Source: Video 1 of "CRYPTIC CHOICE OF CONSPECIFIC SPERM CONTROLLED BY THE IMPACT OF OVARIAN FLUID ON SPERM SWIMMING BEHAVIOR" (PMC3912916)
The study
The authors use in vitro fertilization, sperm competition and sperm behaviour tests in Atlantic salmon (Salmo salar) and trout (Salmo trutta) to ask whether, and how, eggs or the ovarian fluid that bathes them affect which species' sperm fertilize.

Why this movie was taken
It is a representative recording of salmon sperm activated in salmon ovarian fluid, for comparison with sperm activated in river water. Single panel, no fluorescent marker: unlabelled sperm appear bright on a dark background (dark field phase illumination, ×400), in a shallow slide well under a cover slip at 6.5°C. It is described as 6.7 s of recording, starting 3–5 s after activation. No clock or scale bar is visible in the frames supplied; the file's playback speed relative to real time is not certain.

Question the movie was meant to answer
How do salmon sperm swim in this fluid, and what are the shapes of their paths?

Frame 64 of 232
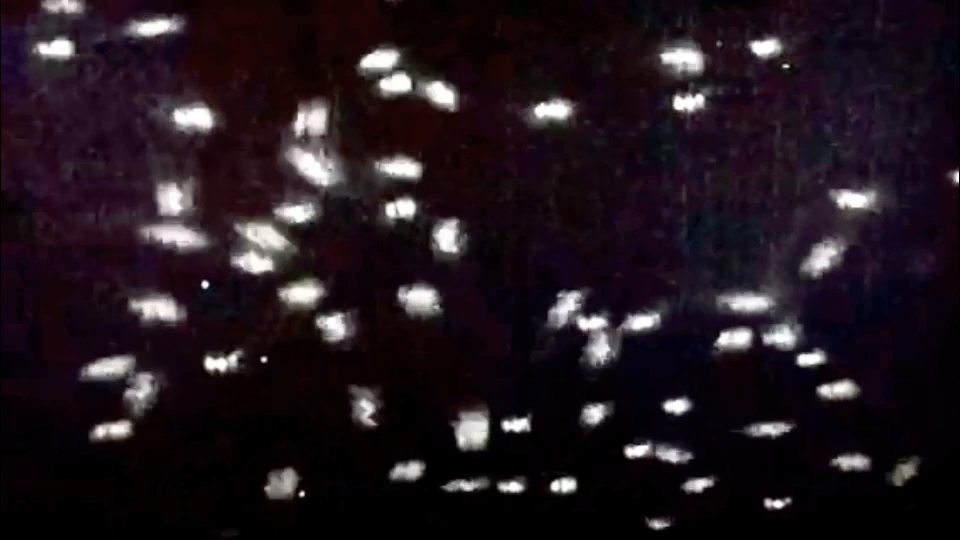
Each bright body is an Atlantic salmon sperm cell: a small head, a short midpiece whose mitochondria help supply ATP, and one flagellum bent by dynein motors. The head scatters most of the light, so the thin beating tail is not resolved here. The clip's title card names the fluid as ovarian fluid, and this is the first recorded frame after it, stated to be 3–5 s after activation.

In salmonids generally, potassium in seminal plasma holds sperm still. Dilution at spawning lowers it, and membrane hyperpolarization, calcium entry and cAMP signalling switch the flagellum on [PMC5955499]. The cell then has only tens of seconds of ATP-limited swimming to find the micropyle, the single canal through the egg coat; salmon sperm have no acrosome to make another way in. Calcium also affects the asymmetry of the beat, and so how tightly a path curves. In rainbow trout, sperm activated in water swim in tight circles, whereas in ovarian fluid the beat is more symmetric and paths are straight or arced [PMC8430650]. The movie probes this in salmon, with no egg present.

Many of the several dozen heads are smeared in differing orientations, as expected if cells move during the exposure; others are crisp doublets that may not be moving. A few compact, sharp points are dust in the optics, since the same pattern recurs in the companion movie. The sperm are scattered rather than clumped. One frame cannot show direction or path curvature.

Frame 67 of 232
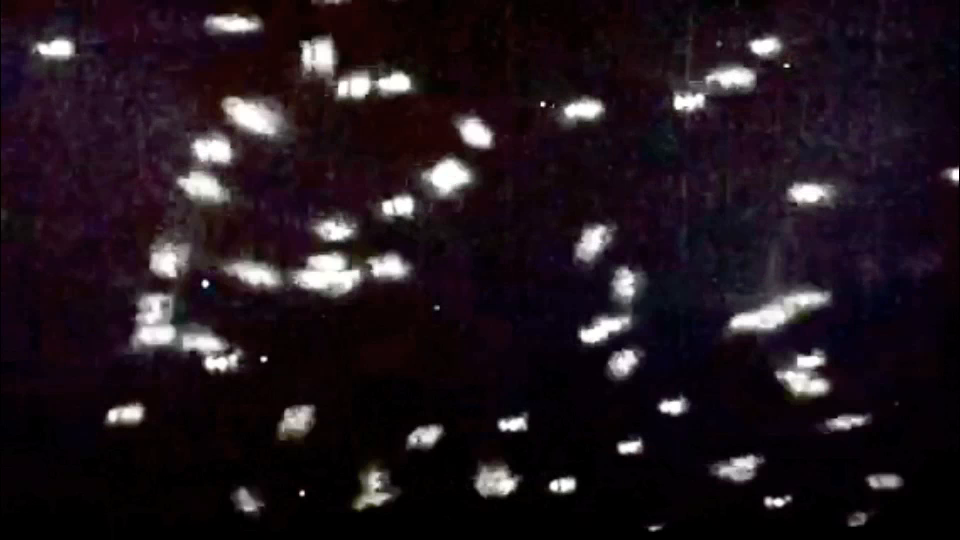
Most of these salmon sperm are swimming actively, each under its own propulsion. Neighbours travel in different directions: one near the top edge goes right, one at the right goes left, and several at centre-left climb or head diagonally, most by about one or two image-widths of a head. Drift of the fluid would carry them together, and about a dozen heads barely move at all. Two swimmers at upper centre converge until their images overlap, with no sign yet that they stick.

Dynein-driven flagellar beating is the likely engine. A few tracks, such as one at upper right, bend slightly, consistent with an asymmetric, calcium-tuned beat, but this interval is too short to show arcs or circles. All cells seem to pause and then jump together, which is uneven frame timing, so speed cannot be judged.

Several doubled heads stay put, so doubling is not a sign of movement; those cells may be inactive or stuck to glass.

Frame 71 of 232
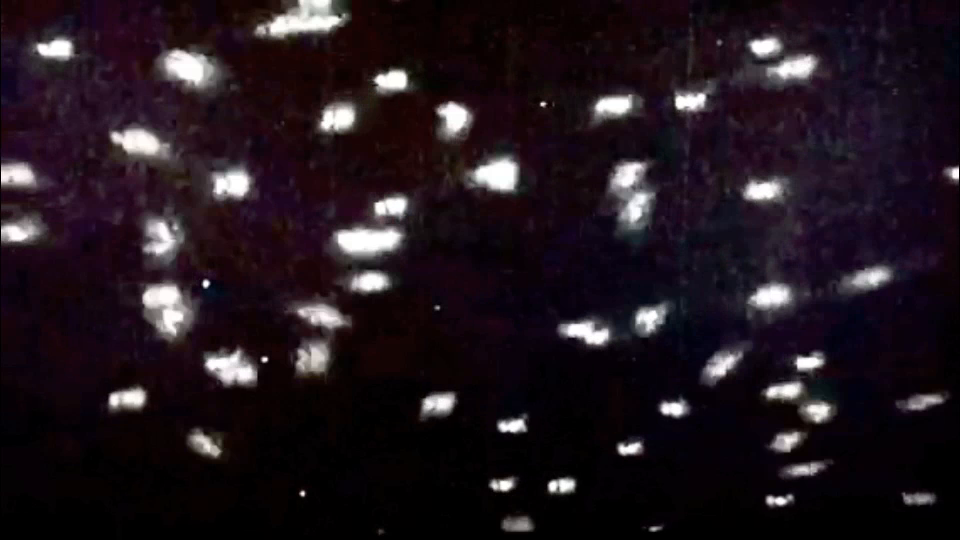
The salmon sperm keep swimming independently, and they meet often without sticking. The pair that had merged at upper centre parts, one climbing and the other going right, where a third swimmer now overlaps it. At upper left, two sperm heading opposite ways pass closely without visibly changing course. The cells may be passing at different depths in the well, so these need not be contacts, but nothing shows clumping.

Most active cells hold nearly straight courses over one to two head-lengths, as expected if beat asymmetry is weak, although a short piece of a wide arc would look the same. Relative speeds can be compared because all share this interval: some sperm cover about twice the distance of others, probably reflecting differences in beat, energy supply or drag near the glass. The same roughly ten heads stay put, even when swimmers pass.

Correction: not all elongated images are motion smear, since the long streak at right separates into three cells.

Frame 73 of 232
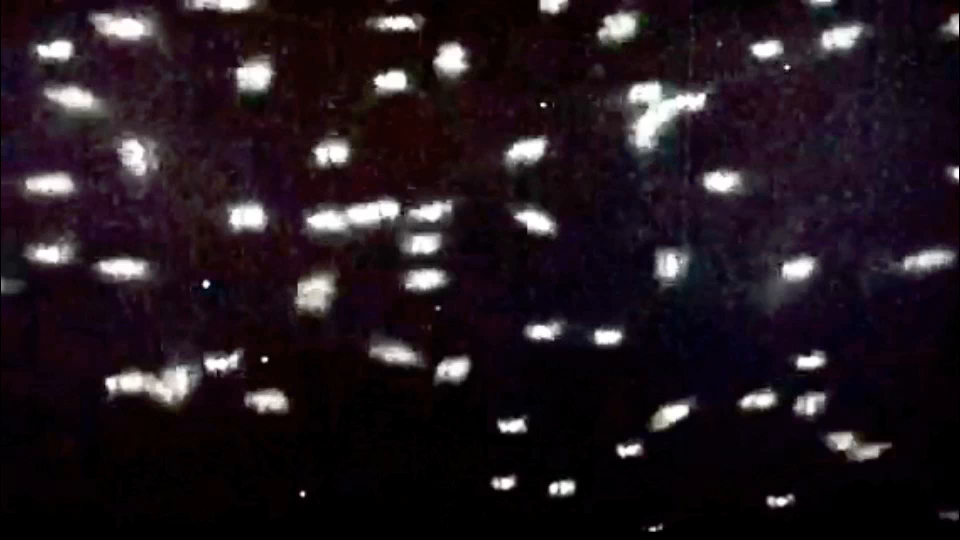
The sperm keep their headings as they swim through one another's images, so each flagellum still appears to drive its cell independently. Several overlapping groups come apart. At upper centre, two heads diverge, one climbing and one descending to the right. Just below and to the left, a bright streak resolves into leftward and rightward swimmers. At lower left, a swimmer leaves a stationary sperm behind without dragging it, which argues against lasting adhesion there. New overlaps, such as the Y-shaped group at upper right, are therefore probably crossings too, perhaps at different depths.

Tracked swimmers change direction little between successive steps, so no tight turning appears, though wide arcs remain possible. All moving cells advance less in the second step, which reflects frame timing rather than fading ATP.

Motility is graded: one sperm at lower left creeps a fraction of the distance its fast neighbours cover. Weak beating, damage or drag against glass could explain this.

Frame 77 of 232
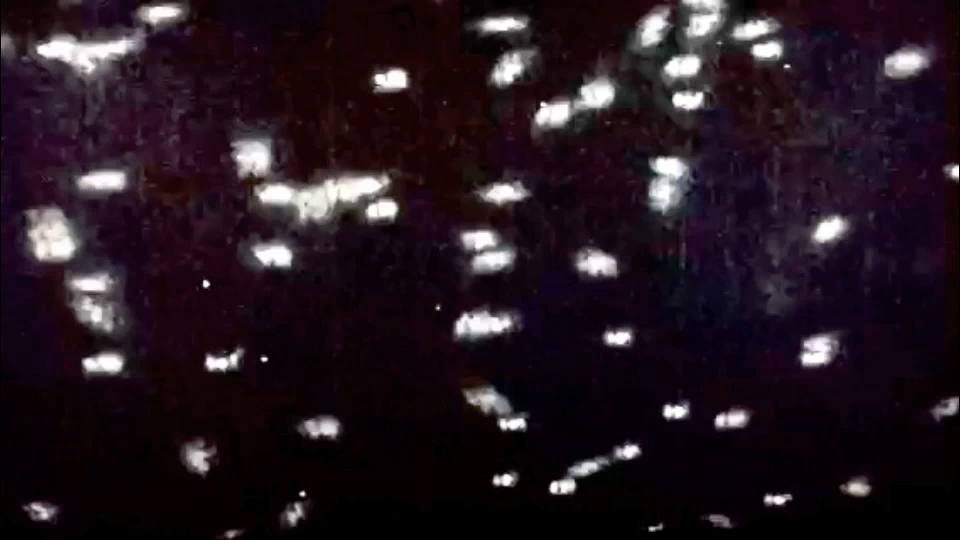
The activated salmon sperm keep their independent courses, and the overlaps again come apart. The Y-shaped group noted earlier at upper right separates: its swimmers climb away while a motionless sperm stays where it was. At lower right, a swimmer passes over two motionless sperm in turn, moving down and left, without dragging either one. Adhesion strong enough to trap a swimming cell is therefore not evident here, though the cells may be at different depths.

Three neighbours near the centre swim rightward side by side at similar rates. This is probably coincidence rather than flow or cooperation, because a sperm just below them goes left and another at their right descends.

Most cells that can be followed hold nearly constant headings over about two head-lengths, consistent with a weakly asymmetric beat. The lower-right swimmer's path may flatten slightly, but overlap with its neighbours blurs its position. One sperm right of centre only creeps, another sign of graded motility. The larger final step is shared by all swimmers, so it reflects frame timing, not faster beating.

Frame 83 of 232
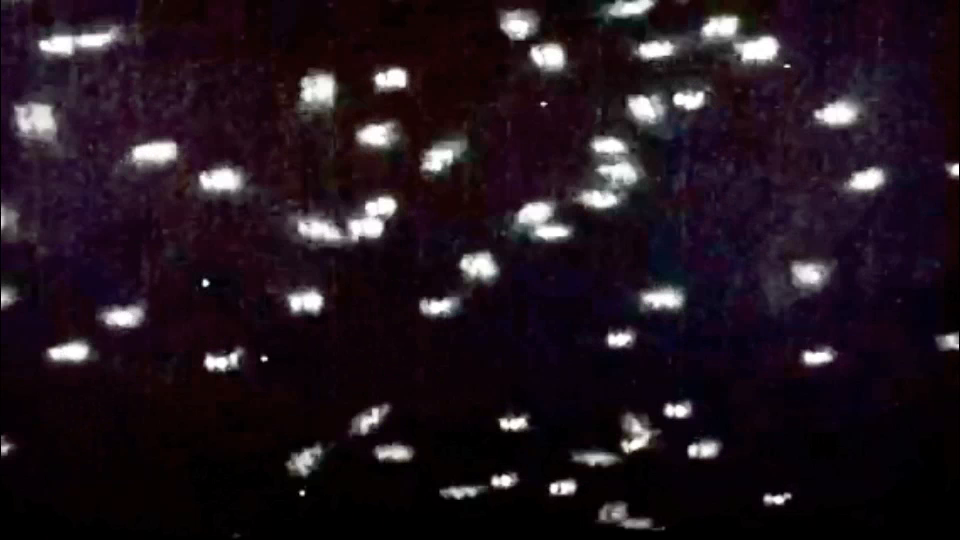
The salmon sperm still swim independently, and the longer tracks now show curvature. The clearest is the slow sperm at lower left: it has turned counterclockwise throughout, from climbing rightward to level leftward, more than 100° since the first recorded frame. Slow swimming and a tight path in one cell suggest a weak, asymmetric beat, probably calcium-tuned, or drag near the glass.

The lower-right swimmer that passed two motionless sperm goes on leftward past a third, its descent flattening to nearly level. Most others hold nearly straight courses over two or three head-lengths.

The rightward neighbours near the centre now spread: two overlap, then one climbs away from the other, supporting coincidence rather than cooperation. Just below, a merged streak parts into a climbing and a leftward sperm.

Motility differs even among neighbours leaving one cluster left of centre: one sperm climbs about twice as fast as another, while a third creeps down past a motionless sperm. The creeper stays close alongside, so brief contact is possible, but no lasting clump forms.

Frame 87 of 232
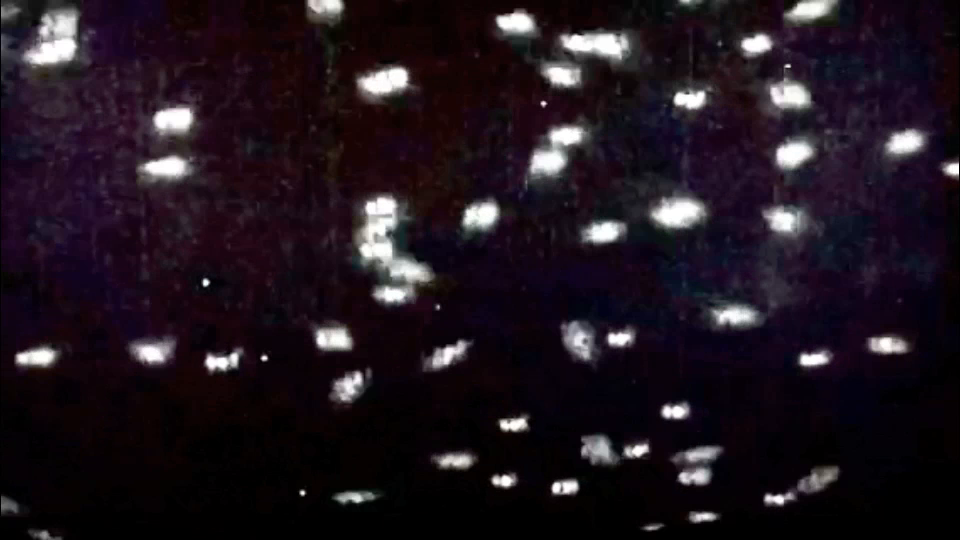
Path curvature differs from one salmon sperm to the next. The slow sperm near the left edge gives the strongest arc: it keeps turning counterclockwise, past level leftward and into a descent, about 140° since the first recorded frame, and so looks set on a curved course rather than making one brief turn. A persistently asymmetric beat, probably calcium-tuned, could explain it, as could swimming close to the glass.

At lower left, two other sperm set off almost parallel, up and to the right. The leading one stays nearly straight, while the one behind veers until it climbs steeply, a turn of roughly 40° over about three head-lengths, clear of other sperm.

Most others hold their headings. The leftward swimmer at lower centre, probably the one that flattened earlier, now runs level and straight.

Motionless sperm still do not trap swimmers. One cell descends over a motionless sperm left of centre without shifting it, and at upper right a blended image resolves into a motionless sperm and a departing swimmer. Right of centre, however, two rightward sperm merge and travel on together; shared heading or brief contact would look alike.

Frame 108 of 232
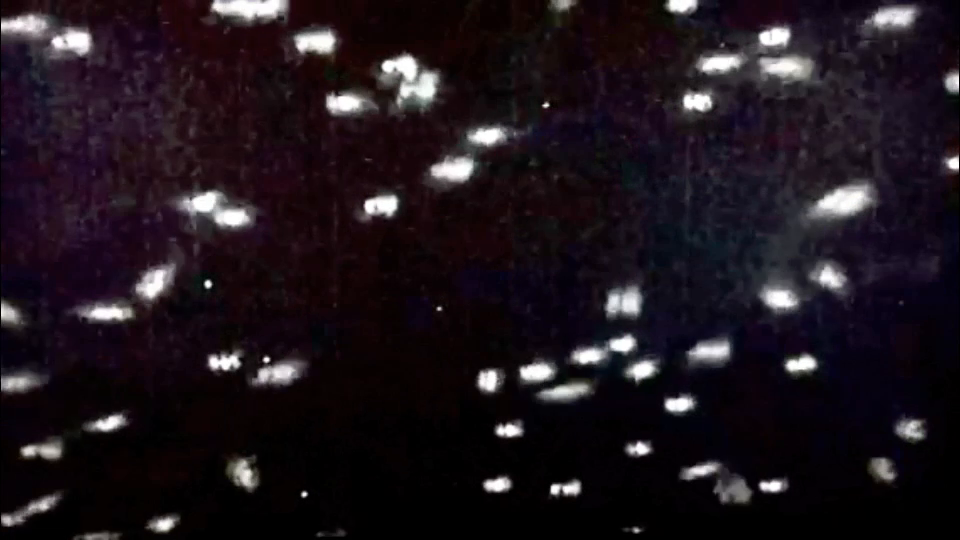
The salmon sperm remain vigorously motile, and longer tracks now show broad arcs, more of them counterclockwise than clockwise as viewed. One cell rising from lower centre levels off leftward and starts down at lower left, a turn of nearly 100° over about ten head-lengths. Another, crossing lower right, swings from rightward to climbing. The slow left-edge sperm turns through the bottom of its path and is heading right again, so it has nearly completed a loop, if followed correctly as another sperm passes it.

Clockwise arcs occur too: a fast sperm from left of centre rises, levels and descends toward lower right, bending about 80° over a much longer path, so a shared current is unlikely. Others are gentle, like the one climbing from near the centre to the top edge with its heading swinging only about 20°. Weakly asymmetric beats would suffice; each cell's roll or nearness to different glass surfaces could set the sense, but the flagella are unresolved.

The lower-left sperm that veered earlier now runs almost straight up and right, so that veer was temporary.

The stacked group left of centre disperses, leaving only its nearly motionless member. Other motionless sperm also stay put as swimmers cross them, so lasting adhesion remains unsupported. No general loss of motility is visible yet.

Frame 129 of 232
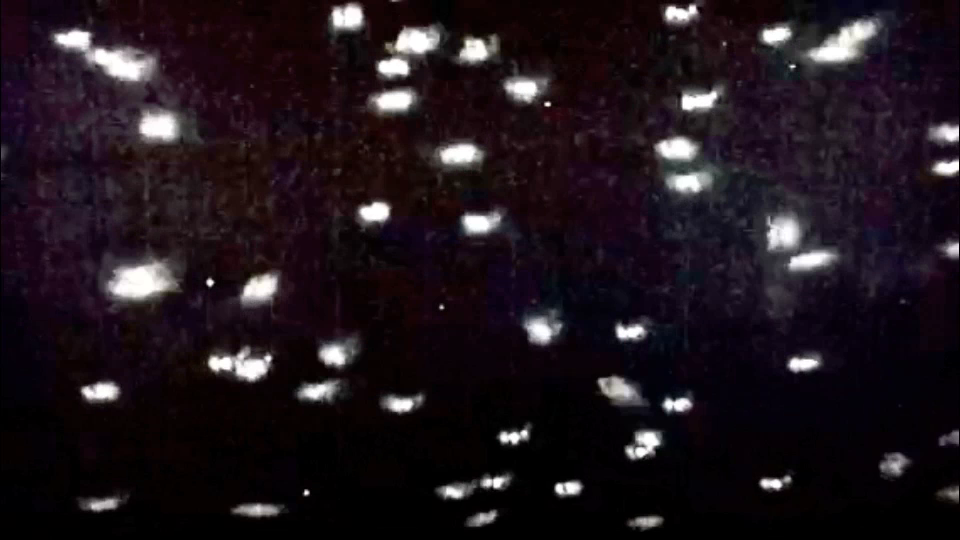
One salmon sperm has now swum a full circle. The slow cell at the left edge comes back, by about frame 121, to where it was in the first recorded frame, having turned counterclockwise all the way; the lap took some 57 frames, about 2.3 s if playback is real time, around a loop three to four head-images wide.

Many faster sperm follow pronounced but wider arcs. One that set off leftward above the motionless cell at upper centre-left turns 60–70° into a vertical descent. Another, coming from upper right toward the centre, swings from leftward-down to almost straight down. A third, right of centre, climbs through vertical and then veers left.

These start on different headings yet all turn counterclockwise as viewed, while motionless sperm stay put, so a common current is unlikely. A persistently asymmetric beat, probably calcium-tuned, could explain it; swimming near one glass surface can also give a shared handedness. The trait is not uniform: the neighbour that began beside the first arcing sperm keeps a much straighter diagonal and bends slightly the opposite way.

That arcing sperm crosses the motionless cell without being held. No general loss of motility is visible.

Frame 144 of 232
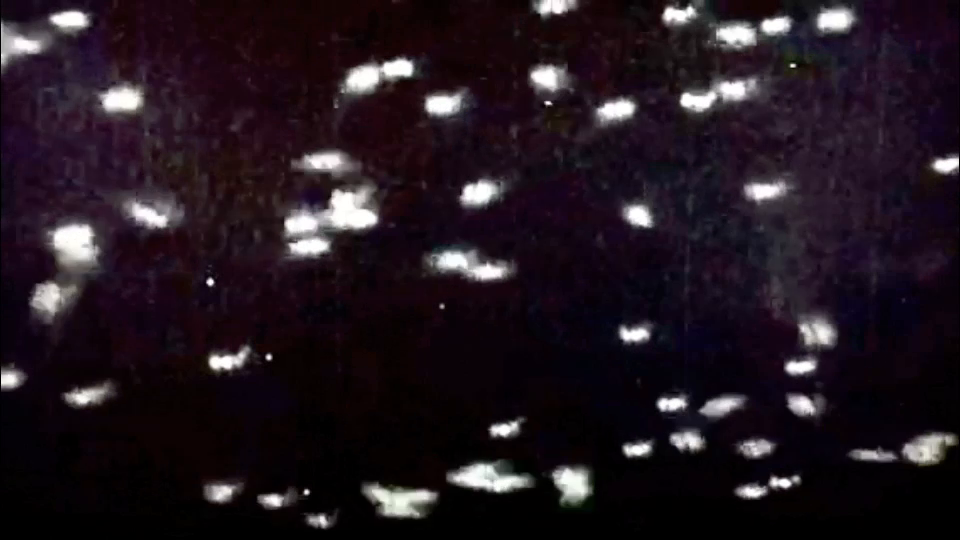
Many salmon sperm keep turning counterclockwise as viewed, which strengthens the shared handedness noted earlier. Right of centre, one swimmer swings from leftward and slightly down to nearly straight down, about 80° over some six head-lengths. Another curves down from upper right until it passes vertical. A third climbs leftward from below centre, then levels off toward the motionless cell at upper centre-left.

Because these cells start on different headings, consistent flagellar asymmetry explains the bias better than flow. Calcium could set that asymmetry, or cells could be circling close to one glass surface; these frames cannot separate the two. Curvature still varies, as some central sperm climb almost straight, and no further circle closes here.

About four swimmers converge above the centre, then four leave in different directions. Their identities blur where they overlap, but they do not form a lasting clump. Motionless sperm stay put, and vigorous swimming continues without obvious energy failure.

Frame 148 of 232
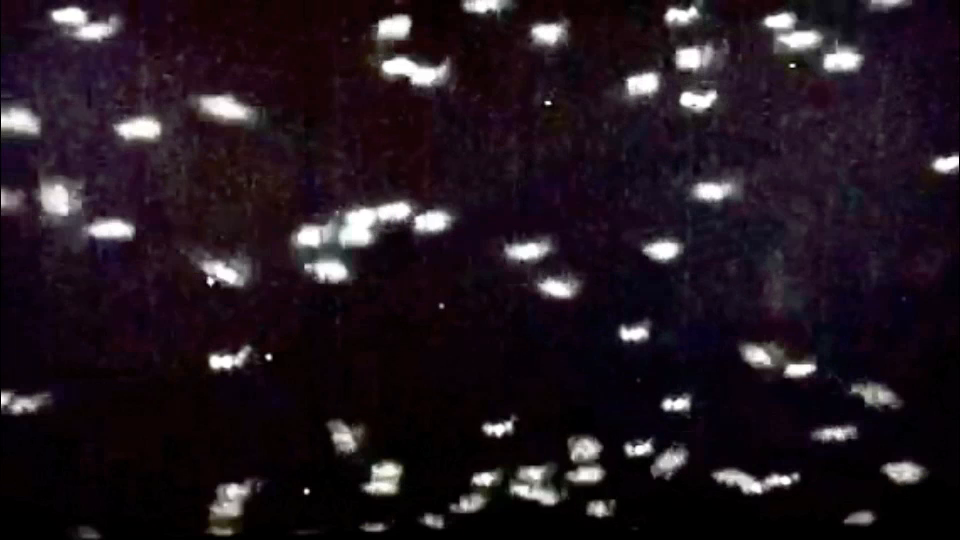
The salmon sperm keep their independent headings through another set of crossings. At the left edge, one blended image splits into a leftward and a rightward swimmer while a third climbs past. At lower right, two sperm pass the same motionless cell in opposite directions without moving it, so trapping remains unsupported.

The counterclockwise bias continues but is not universal. A leftward sperm near the centre steepens downward by about 10°, and a rightward one at lower centre tips upward by a similar amount, while the diagonal descender at left simply holds its course. Of two sperm leaving the centre to the right, the upper stays nearly straight while the lower bends slightly clockwise. That mixture probably reflects differences in beat asymmetry, or in each cell's roll or distance from the glass. These tracks span only two or three head-lengths, so they add little about circling.

The crowd left of centre is still overlapped, although one sperm swims rapidly out up and left. Crossing or brief contact could explain the rest. Motility shows no obvious decline over this short interval.

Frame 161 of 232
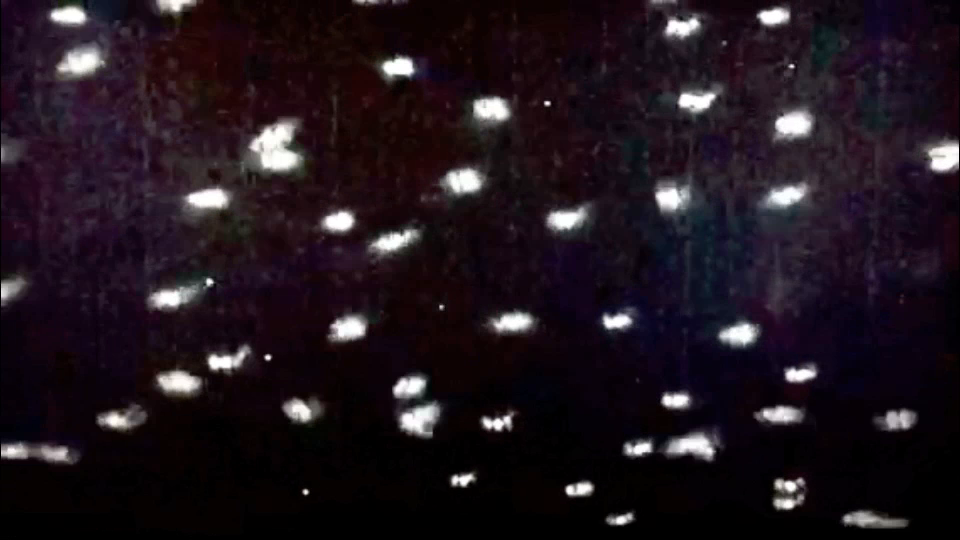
The crowd of salmon sperm left of centre breaks up completely, which settles the question left open earlier: its active members were crossing or touching only briefly. Just one nearly motionless cell remains. Below it, a climbing sperm passes through the images of two descending cells in turn, and all three separate.

The counterclockwise bias persists: among the tracks that clearly bend here, roughly four turn that way for each one that turns clockwise. One sperm leaving the group to the right curves into a nearly vertical climb, roughly 40–55° over about four head-lengths, and another leaving downward to the right flattens to level. The exceptions are real, however: the first one's follower bends clockwise on its way out, and a leftward departing sperm flattens in that sense by about 20°. A shared handedness for most cells, but not all, suggests that beat asymmetry, probably calcium-tuned, has a preferred side, with the minority perhaps rolled over or near the opposite glass surface.

Vigorous swimming persists without an evident energy decline.

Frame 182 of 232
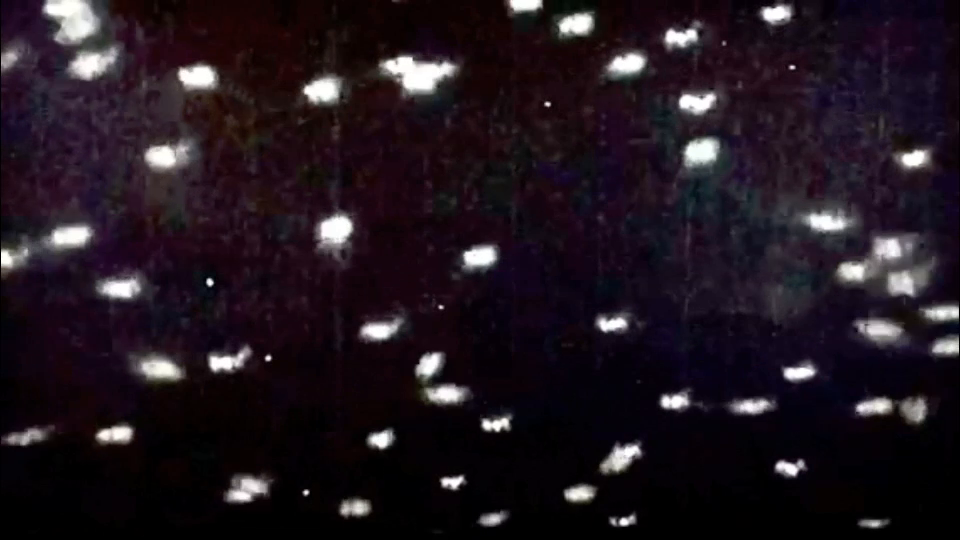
Curved swimming tightens into most of a loop in a second cell. The salmon sperm that left the crowd and curved upward now climbs, levels off leftward at upper centre and starts down: about 130–140° counterclockwise in this interval over some six head-lengths, and about 240° since it set off. At the left edge the slow circling sperm, if followed correctly out of view and back, rounds the bottom of another lap. Another, right of centre, passes a motionless cell and turns from rightward to steeply climbing, roughly 70° in the same sense.

Fast sperm bend both ways. Two of the fastest, one crossing from the centre to the right and one from left to upper centre, bend gently clockwise, while another descends along the left side and sweeps about 60° counterclockwise into a rightward course over a long path. Speed therefore goes with wide arcs rather than with one turning sense, as would follow if each beat turns a fast cell less per distance travelled.

Slow cells need not curve: a slow climber near the centre runs nearly straight. It merges with a descending sperm, and both leave on their original headings, again arguing against adhesion. Vigorous swimming continues, without evident energy failure.

